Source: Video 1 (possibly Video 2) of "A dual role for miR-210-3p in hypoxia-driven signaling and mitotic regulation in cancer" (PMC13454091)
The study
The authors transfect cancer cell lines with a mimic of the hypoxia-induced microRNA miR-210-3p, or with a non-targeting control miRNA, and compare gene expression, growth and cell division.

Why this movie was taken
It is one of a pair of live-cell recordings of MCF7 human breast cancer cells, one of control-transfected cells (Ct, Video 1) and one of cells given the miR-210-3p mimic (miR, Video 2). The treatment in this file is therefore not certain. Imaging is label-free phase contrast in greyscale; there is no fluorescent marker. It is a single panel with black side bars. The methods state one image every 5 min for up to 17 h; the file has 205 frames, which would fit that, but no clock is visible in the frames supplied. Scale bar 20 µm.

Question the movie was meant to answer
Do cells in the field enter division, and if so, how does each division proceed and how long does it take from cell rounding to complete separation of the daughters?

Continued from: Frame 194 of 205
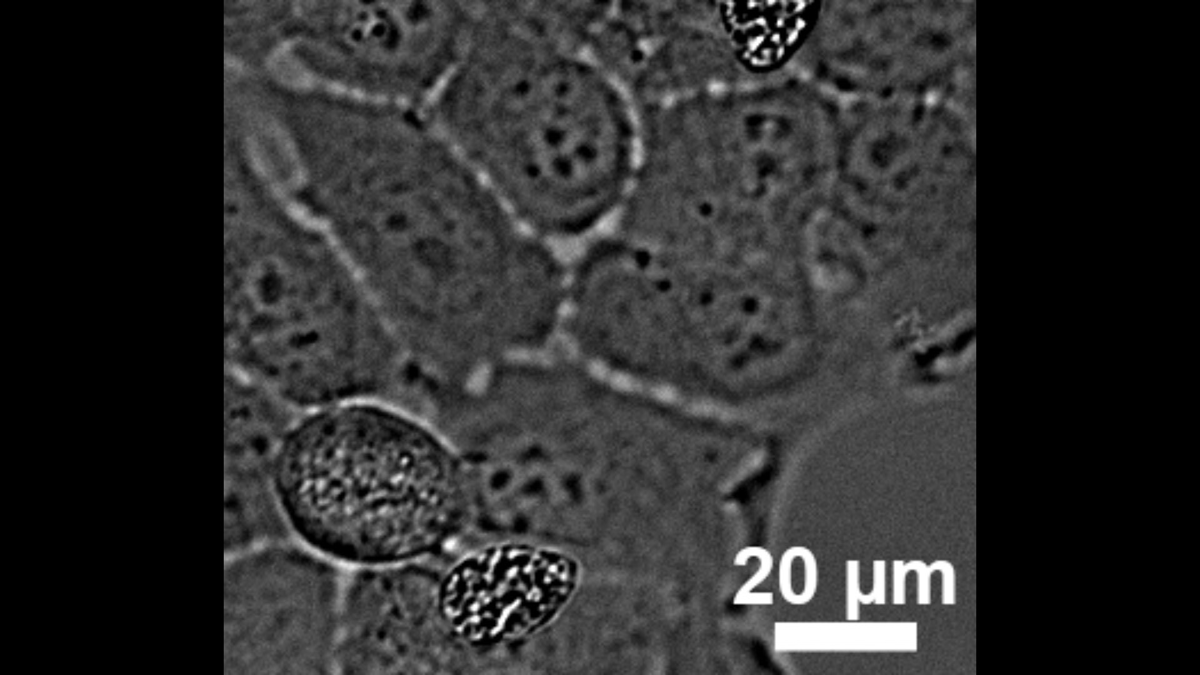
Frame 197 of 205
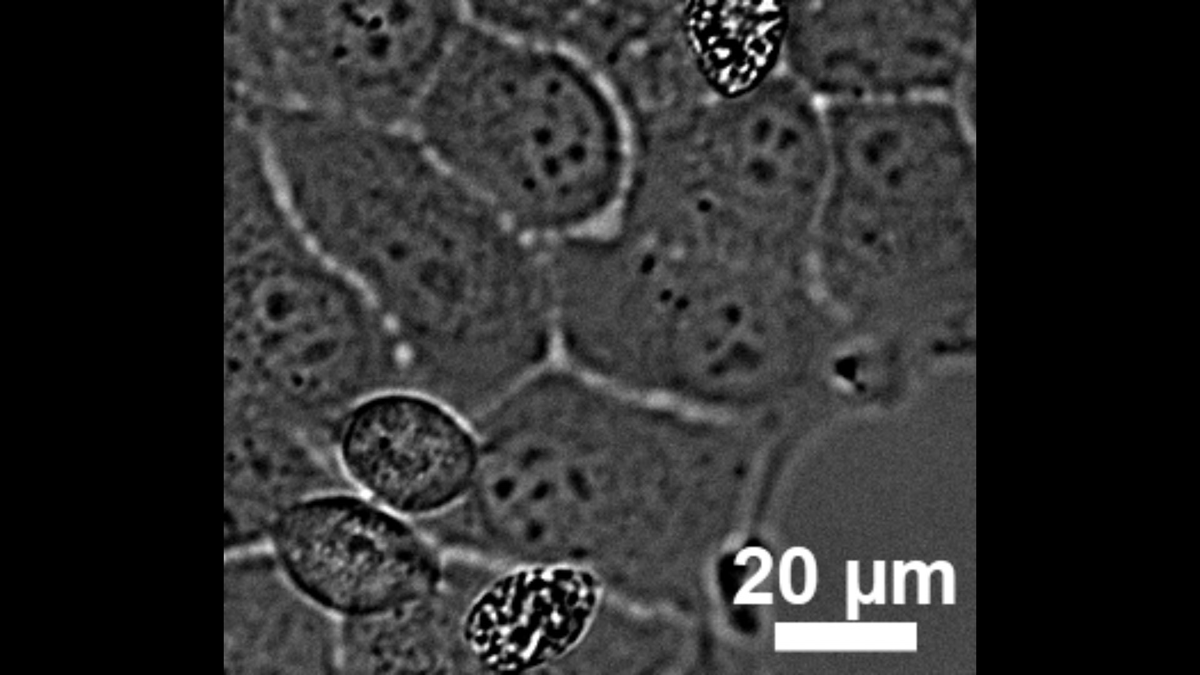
The rounded cell beside the first postmitotic cell divides, confirming that it was mitotic. Within 5 minutes (nominal timing) its dark material resolves into two clusters near opposite sides, with a clearer zone between, as when anaphase spindle forces pull sister chromatids apart. The split runs roughly perpendicular to the earlier mid-cell band, so that band was probably a metaphase plate. Five minutes later a deep furrow, presumably an actomyosin ring, pinches the cell in two, while small blebs on one daughter suggest cortical pressure being released. After another 5 minutes the blebs have largely gone and a bright border separates two similar-sized daughters, one already drawing out at its ends.

Rounding to deep furrowing took about 35–45 minutes, again without prolonged arrest. Neither daughter shows a clear nucleus, and abscission is not visible.

The inner older sister stays oval with distinct nucleoli, so still in interphase, and its vertex gap narrows to a pocket. The second pair's shared border sharpens, further against furrow regression.

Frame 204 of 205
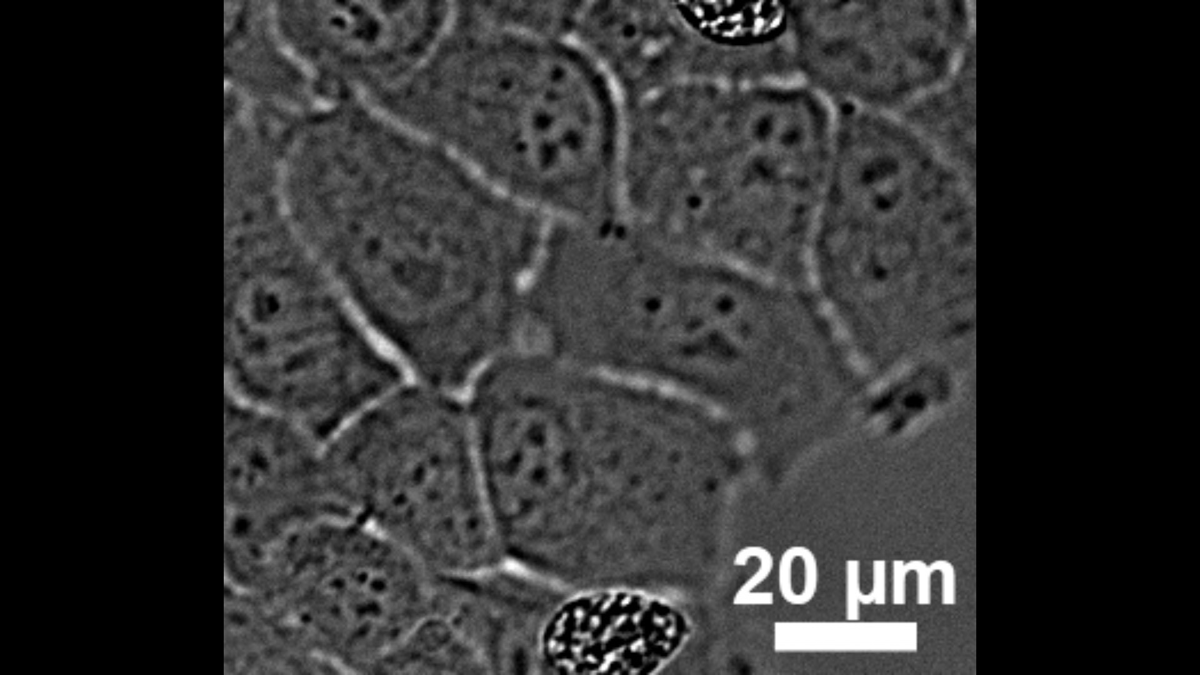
The newest daughters leave mitosis and rejoin the epithelium as early G1 cells. The daughter deeper in the island flattens within 5 minutes (nominal timing) and its sister within 10–20, probably as falling Cdk1 activity relaxes the cortex and adhesions re-form. Bright gaps around the second daughter close, leaving thin borders with the first postmitotic cell and other neighbours. About 40 minutes after deep furrowing, both daughters show scattered dark spots, probably nucleoli re-forming, much as earlier pairs did, although nuclear outlines remain faint. A small dark body crosses the sisters' shared border for at least 15 minutes, perhaps the midbody, so abscission is unproven and complete separation stays untimed.

The inner older sister's pocket closes and its nucleoli persist, confirming junction remodelling rather than mitosis. The outer sister regains a border with its second-pair neighbour.

The two granular bodies were not firmly attached: both shift gradually, one by about 12 µm, above intact cells.

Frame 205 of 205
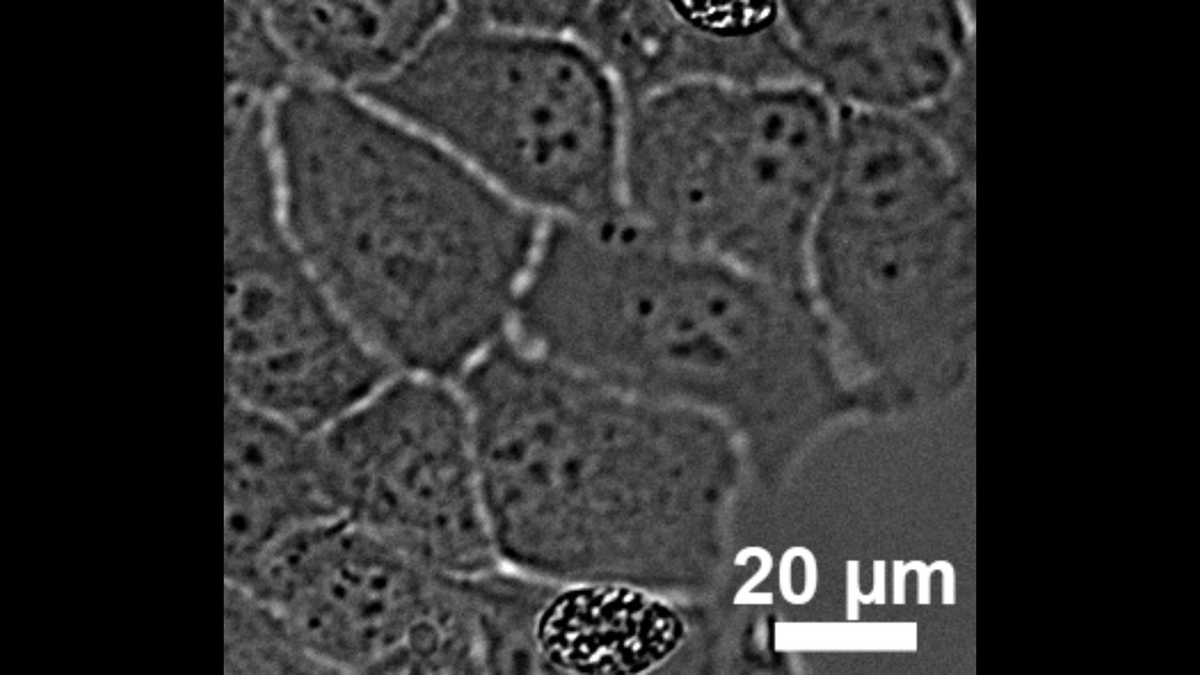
The newest daughters remain in early G1 in this last 5-minute step (nominal timing), and no cell rounds or divides. Both stay flat, with scattered dark spots that fit re-forming nucleoli, somewhat crisper in the daughter deeper in the island. The border between the first postmitotic cell and its newest neighbour bows near the top, and the thickened vertex there resolves into thinner borders, probably through junctional tension and small lamellar shifts. The dark body persists at the sisters' border but is now a fainter, oblique streak, so a membrane fold is as likely as a midbody and abscission stays unproven.

At the bay, a compact ruffle at a junction of two marginal cells flattens into thin lamella with a smooth edge, another quick protrusion cycle.

Overall, the three cells whose furrows were in full view went from rounding to deep cleavage in about 35–45 minutes, without prolonged arrest. Complete separation was never resolved, and this movie alone cannot identify the treatment.

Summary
These MCF7 cells form an epithelial island that keeps its contacts while dividing and creeping onto bare substrate. Six divisions, and possibly a seventh, are seen or inferred over about 17 h (nominal 5-minute interval): a marginal cell at 0.3–0.8 h, probably a cell at the field edge at 3.3–3.9 h, two marginal cells at 7.3–8.1 h and 8.5–9.3 h, an interior cell at 10.5–11.3 h, and a neighbour of the first postmitotic cell at 15.6–16.3 h; a newborn-sized round body that flattens at the field edge near 15.5 h may be the daughter of another. Where visible, nucleoli fade, the cell rounds, presumably through loosened adhesion and cortical tension, chromosomes line up and separate, and a furrow, probably actomyosin, cleaves it. Daughters flatten within about half an hour, and small nucleoli reappear within about an hour as early G1 begins. Sisters and neighbours then rebuild borders that repeatedly fade, overlap and re-form, while marginal lamellae protrude and collapse in cycles, slowly filling the bay. Coarse granular bodies are probably dead or detached cells: one stayed round for over nine hours until it left the field, and another broke loose near 14.9 h.

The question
Cells do divide, and promptly. Three show rounding and a furrow into two similar-sized daughters in full view (frames 88–98, 102–112 and 187–196): rounding to deep furrow took about 40–45, 40–45 and 35–45 minutes. The first and third also show a metaphase plate and separating chromosomes. Two more lie partly outside the field, but both daughters appear, about 20–30 and 40–50 minutes after rounding (frames 5–10 and 127–137). The edge divisions (frames 40–50 and 186–192) are inferred from rounding or respreading alone. No arrest or failed cleavage was seen. Time to complete separation is unanswered because abscission was never resolved.

The paired recording behaves differently: its one fully visible rounded cell becomes spherical by about frame 90, shows a band of dense material at times, and is still an undivided sphere at frame 205, more than nine hours later. In other cell lines miR-210-3p targets PLK1 mRNA, and losing PLK1 arrests mitosis (PMC4861912). This file is therefore more likely the control and its pair the mimic, but that is an inference from one arrested cell; the label does not settle it.

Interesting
1. The first postmitotic cell began G1 with many small nucleoli, held six or seven at about 4 h and five from about 8 h to the end (frames 27, 53, 100, 146, 205). Early fusion followed by a long stable state fits models in which chromatin slows nucleolar coalescence (PMC8613291), or MCF7's abnormal karyotype may supply many active rDNA sites. I am confident of the plateau, unsure of the cause. Nucleolin or UBF live imaging, with rDNA FISH, would test this.

2. A neighbour pushed cytoplasm between the older sisters around 10 h, and their contact later partly returned (frames 122–152). Neighbours may help shape new sister junctions, or this may be ordinary lamellar overlap. Confidence in the wedge is fairly high, in its role low. E-cadherin-GFP with mosaic membrane labels, and Rac or myosin inhibition in the neighbour, would separate these.

3. Two nearby marginal cells divided about an hour apart (frames 88–112). They could be sisters from an earlier division, free-edge spreading could promote cycling through YAP, or it could be chance; confidence is low. Lineage tracking with FUCCI and YAP reporters in many larger fields would test this.

